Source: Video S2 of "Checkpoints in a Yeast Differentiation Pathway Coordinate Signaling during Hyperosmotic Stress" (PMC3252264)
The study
The authors expose Saccharomyces cerevisiae to mating pheromone and to high external salt, alone or together, and ask how cells handle the two signals, which act through MAP kinase pathways that share components. They use microscopy, reporter genes, immunoblots and mating assays.

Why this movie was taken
It belongs to a set of three in which MATa cells receive alpha factor pheromone alone or with one of two KCl concentrations. Here cells sit on a slide coated with synthetic dextrose medium in 2% agar containing 100 µM alpha factor plus 0.5 M KCl. The grey image is taken to be differential interference contrast (60x objective), with no fluorescent marker; it shows cell outline and shape. Cells were scored for buds and for mating projections (shmoos), the shape change associated with pheromone. Single panel; one frame every 15 min, with a printed clock running from 15 to 300 min. No scale bar is given.

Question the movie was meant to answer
What happens to cell shape and budding over time when pheromone and salt are given together?

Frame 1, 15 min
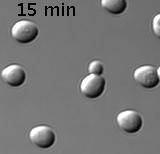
These haploid MATa yeast are deciding between budding, mating and surviving osmotic stress, and at 15 min they show no visible mating response. From other work, alpha factor binds the receptor Ste2 and frees Gβγ, which recruits the scaffold Ste5 and drives the kinase chain Ste11, Ste7 and Fus3/Kss1. Fus3 acts through Far1 to hold cells in G1, while Gβγ, also via Far1, directs Cdc42 and actin to one site, where a shmoo grows. High salt draws water out and activates Hog1 through Pbs2, fed by the Sln1 branch and by the Sho1 branch, which also uses Ste11; Hog1 promotes glycerol build-up, restoring turgor. With Ste11 and Ste20 shared, the test is whether cells run both programmes together or put one first.

Most cells in view are smooth, unbudded ovoids, consistent with G1, and none has a pointed projection. The central mother carries a round bud well under her own size, so she passed Start, probably before treatment, and would normally finish division before pheromone could arrest her. The cell at the edge touches a cut-off neighbour that could be its bud. Osmotic shrinkage cannot be judged without a pre-salt frame, and lack of shmoos this early does not yet show that salt is blocking mating.

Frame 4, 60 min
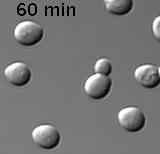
The cells are regaining size but have not yet committed to either shape programme: by 60 min the whole unbudded cells are about 10% wider, with no new bud and no projection. They enlarge on all sides, fastest between 15 and 30 min and more slowly afterwards. That timing fits water returning as Hog1-driven glycerol restores turgor, with ordinary wall growth probably adding to it; size alone cannot separate the two.

The unbudded cells are probably held in G1 by Far1, by a Hog1-dependent delay in G1 cyclin expression, or by both. Growth without visible polarisation suggests Cdc42 has not yet built a stable mating site, although shmoos often take over an hour even without salt, so a block is not shown.

The central bud enlarges more in proportion than its mother, so polarised delivery to it probably continues, but its neck persists and it remains clearly smaller. In other work Hog1 also delays G2/M, which could contribute to this slow progress.

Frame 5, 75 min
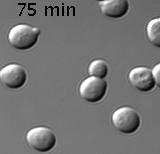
At least one unbudded cell has now apparently chosen division over mating: the upper-left cell, smooth at 60 min, carries a small rounded knob by 75 min. The knob is narrow where it joins the cell, which fits a new bud better than a shmoo, whose broad base tapers from the cell body, though further growth must confirm this.

If it is a bud, G1 cyclin–Cdc28 has carried this cell through Start and focused Cdc42, septins and secretion at a bud site, so my earlier suggestion of a G1 hold does not apply to it, at least not lastingly. Salt may have weakened pheromone signalling to Far1. Alternatively, the cell passed Start before arrest took hold, and osmotic stress, known to disperse polarised actin temporarily, delayed its bud.

The central bud enlarges again while its mother barely changes, so growth still favours the bud. The other whole unbudded cells remain smooth, and no clear shmoo has formed.

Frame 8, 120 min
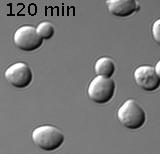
The population is now splitting: some cells complete a bud while others begin the mating programme, so salt has not abolished the pheromone response. The upper-left cell's knob swells into a round bud over half its mother's width, joined by a narrow neck, which confirms that this cell passed Start. From 90 min the lower-right unbudded cell instead draws out one broad, tapering tip and is pear-shaped by 120 min, an early shmoo. The left-hand and bottom cells turn slightly angular or elongated, possibly early polarisation.

Probably Hog1 activity has fallen as turgor recovered, letting Fus3 and Gβγ–Far1 signalling hold G1 and focus Cdc42. A merely slow pheromone response would look similar.

The cut-off top cell forms a corner at 105 min and a narrow knob by 120 min, probably a bud; so late a Start would suggest that arrest is incomplete. The central bud has nearly stopped growing while its mother tapers toward the neck, perhaps redirecting growth there, although the pair remains joined.

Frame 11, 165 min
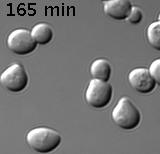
The unbudded cells are now carrying out the mating programme more widely, while cells already past Start continue to build buds. The lower-right cell sharpens into a teardrop, and the bottom and left-hand cells also extend a tapering end. All three lengthen by roughly 10% with almost no widening, so wall growth is now concentrated at one site, unlike the earlier all-round enlargement. Cdc42 and actin-guided secretion probably maintain that site under Gβγ–Far1 control, although the projections remain short and blunt.

The upper-left bud keeps enlarging while its mother barely changes, and the top cell's knob becomes a round bud, confirming a late Start. No whole unbudded cell starts a bud, consistent with Far1-mediated G1 arrest in those that had not committed.

The central bud's pause was temporary: it lengthens toward the neck, and both partners become broader and squarer there. Probably they have finished cytokinesis and are polarising beside the division site, but a septum is not resolved.

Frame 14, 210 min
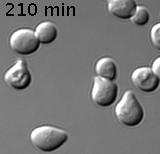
The unbudded cells push their mating projections further, with no new bud started, so pheromone arrest and polarised growth now continue despite the salt. The lower-right and bottom cells lengthen by roughly another 10% at almost constant width, showing that secretion stays at the site chosen earlier. Their tips remain broad and tapering.

The left-hand cell sharpens until 195 min, then by 210 min bears a narrow tip above a coarsely textured, slightly smaller-looking body. This abrupt change could reflect vacuole remodelling or damage where the wall is being loosened; pheromone-treated yeast sometimes lyse in other work. Focus may contribute, and death is not shown.

The central mother grows a corner on one side of the old neck and her partner squares off on the other, strengthening the case that they have divided and are polarising separately. The upper-left bud has nearly stopped enlarging, perhaps as its cell cycle finishes, while the top bud still grows slightly; both remain attached.

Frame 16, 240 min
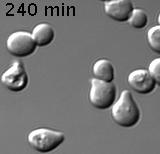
The lower-right cell keeps adding wall at one mating site. Its projection lengthens and its flanks turn concave, while the body stays equally wide, so it is now a distinct shmoo rather than a teardrop. Cdc42-guided secretion has probably stayed focused there under sustained Gβγ–Far1 signalling. The central mother's corner also becomes a small point beside the old neck, fitting weaker polarisation there.

The bottom cell stops following this course: it is still largely smooth at 225 min, then by 240 min it is coarsely granular and slightly smaller. The left-hand cell changed in the same way earlier and has neither recovered nor clearly extended its tip, which strengthens damage over transient vacuole remodelling. Both may have leaked contents through wall weakened at the growing tip, but without a viability dye death remains unproven.

The upper-left pair stays smooth, attached and almost unchanged, with neither partner polarising. No cell starts a new bud, consistent with continued arrest.

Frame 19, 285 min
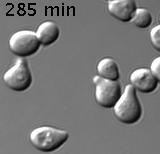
The left-hand and bottom cells show that the granular state is not simply death. The left-hand cell stays coarse at 255 min, smooths from 270 min, and by 285 min is smooth and nearly 10% wider, with a clearer necked projection. The bottom cell is coarsest at 255–270 min, then partly smooths and lengthens slightly. This corrects my leaning toward lasting damage: reversible vacuole remodelling, or a brief loss of volume that the cells repaired, fits better, though neither is shown.

The lower-right shmoo lengthens by a further 5% or so without widening, so secretion remains focused at its tip.

The upper-left pair now starts to polarise: the mother tapers toward the old neck and is about 10% longer than at 240 min without widening, and her partner's round outline flattens into a corner beside the neck. The central pair took the same course earlier, so this pair has probably also divided and entered a pheromone-responsive G1.

The central mother's point rounds into a small knob with a pinched base by 270 min, beside the old neck where haploids normally bud axially. A new bud would mean escape from Far1 arrest, but it barely enlarges by 285 min, whereas the earlier buds grew visibly in every interval. A narrow mating projection is equally possible. Her partner's corner sharpens.

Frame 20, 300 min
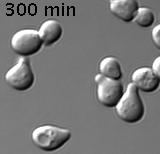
By 300 min the cells still follow separate courses, but polarised growth has spread to cells that budded first. The upper-left pair's younger partner draws out a sharper corner beside the old neck and is longer along that side, while its mother keeps her taper toward the neck. Both have probably finished division and begun, late, the mating growth that the unbudded cells started hours earlier; a second bud is not excluded.

The lower-right shmoo lengthens only marginally this interval, and its tip now reaches the edge cell, which may limit it. It keeps a single necked projection, so the mating site chosen by 120 min has lasted about three hours.

The central mother's knob hardly enlarges above its pinched base, so neither a new bud nor a narrow mating projection can be ruled out, and renewed budding is not shown. Her partner keeps its corner.

The bottom cell's coarse interior resolves into a large rounded compartment, probably a vacuole, without further lengthening. This favours vacuole remodelling over lysis. The edge cell, mottled since about 75 min, remains ovoid, so texture does not track projection growth.

Overall, early size recovery followed by shmoo growth fits osmotic adaptation coming first, with Hog1 probably delaying mating signalling until turgor returns. This movie alone cannot establish that delay.

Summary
Pheromone signals through Ste2, Ste11 and Fus3 to arrest cells in G1 via Far1 and focus Cdc42 at a mating site. Salt activates Hog1, which raises glycerol and restores turgor, and the two pathways share Ste11 and Ste20. None of these molecules was imaged.

At 15 min the cells are mostly unbudded ovoids, with one clear budded pair. By 60 min the whole unbudded cells widen by about 10% on all sides, consistent with osmotic recovery plus ordinary growth; an isolated cell in the pheromone-only movie enlarges far less. The upper-left cell buds by 75 min and the cut-off top cell by about 120 min, so some cells pass Start during treatment.

The lower-right cell begins a tapering tip from 90 min and is pear-shaped by 120 min. The left-hand and bottom cells taper by 165 min. Growth is then confined to one end, giving a distinct lower-right shmoo by 240 min and a necked left-hand one by 285–300 min; the bottom cell stays broader. Both partners of the central pair form corners beside the old neck by 210 min, and the mother's becomes a small knob from 270 min. The upper-left pair polarises beside its neck only at 255–300 min.

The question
Given both signals, cells regain or gain size first, then diverge. Three whole unbudded cells form mating projections (120, 165, 240 and 300 min); the edge cell stays ovoid. Budding is not abolished: new buds appear at 75 and about 120 min. No later bud is certain, and cells that budded first begin to polarise afterwards.

The movie answers the descriptive question clearly for these few cells: 0.5 M KCl permits shmoo formation. The companion movies suggest that salt delays it in a dose-dependent way: the first projections appear at about 45–75 min with pheromone alone, 90–105 min here, and about 150–165 min with 0.75 M KCl, where an isolated cell never forms one. Few cells were filmed per condition, and their starting cell-cycle stages differ. Other work reports that osmotic stress dampens and delays the pheromone response (PMC5469498) and that Fus3 activation is reduced by NaCl (PMC4300490). Hog1's part in the delay seen here needs activity measurements.

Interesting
1. The upper-left pair responds late: its bud nearly stops growing by 210 min, then the mother lengthens about 10% toward the neck from 240 to 285 min and the bud grows a corner beside it. Budding first and then mating growth after division is the likely order, as in the central pair. A new bud is possible. Septin, nuclear and Whi5 markers would place the pair in the cycle.

2. The left-hand cell turns coarse at 210 min, then smooths by 285 min and keeps its projection; the bottom cell shows a large compartment at 300 min. Similar brief coarsening occurs with pheromone alone (120 and 225 min, each smoothing within 15 min), so salt is not required. I favour reversible vacuole remodelling (moderate confidence), though transient leakage or focus could contribute. A vacuole dye with propidium iodide would separate these.

3. The central mother's point beside the old neck becomes a pinched knob by 270 min but hardly grows by 300 min. It could be an axial bud after escape from Far1 arrest or a narrow projection; with pheromone alone a daughter cell makes a narrow mating projection beside its neck. Imaging septin shape and Whi5 exit, with fresh pheromone or a *bar1Δ* strain to test whether alpha factor was degraded, would help.

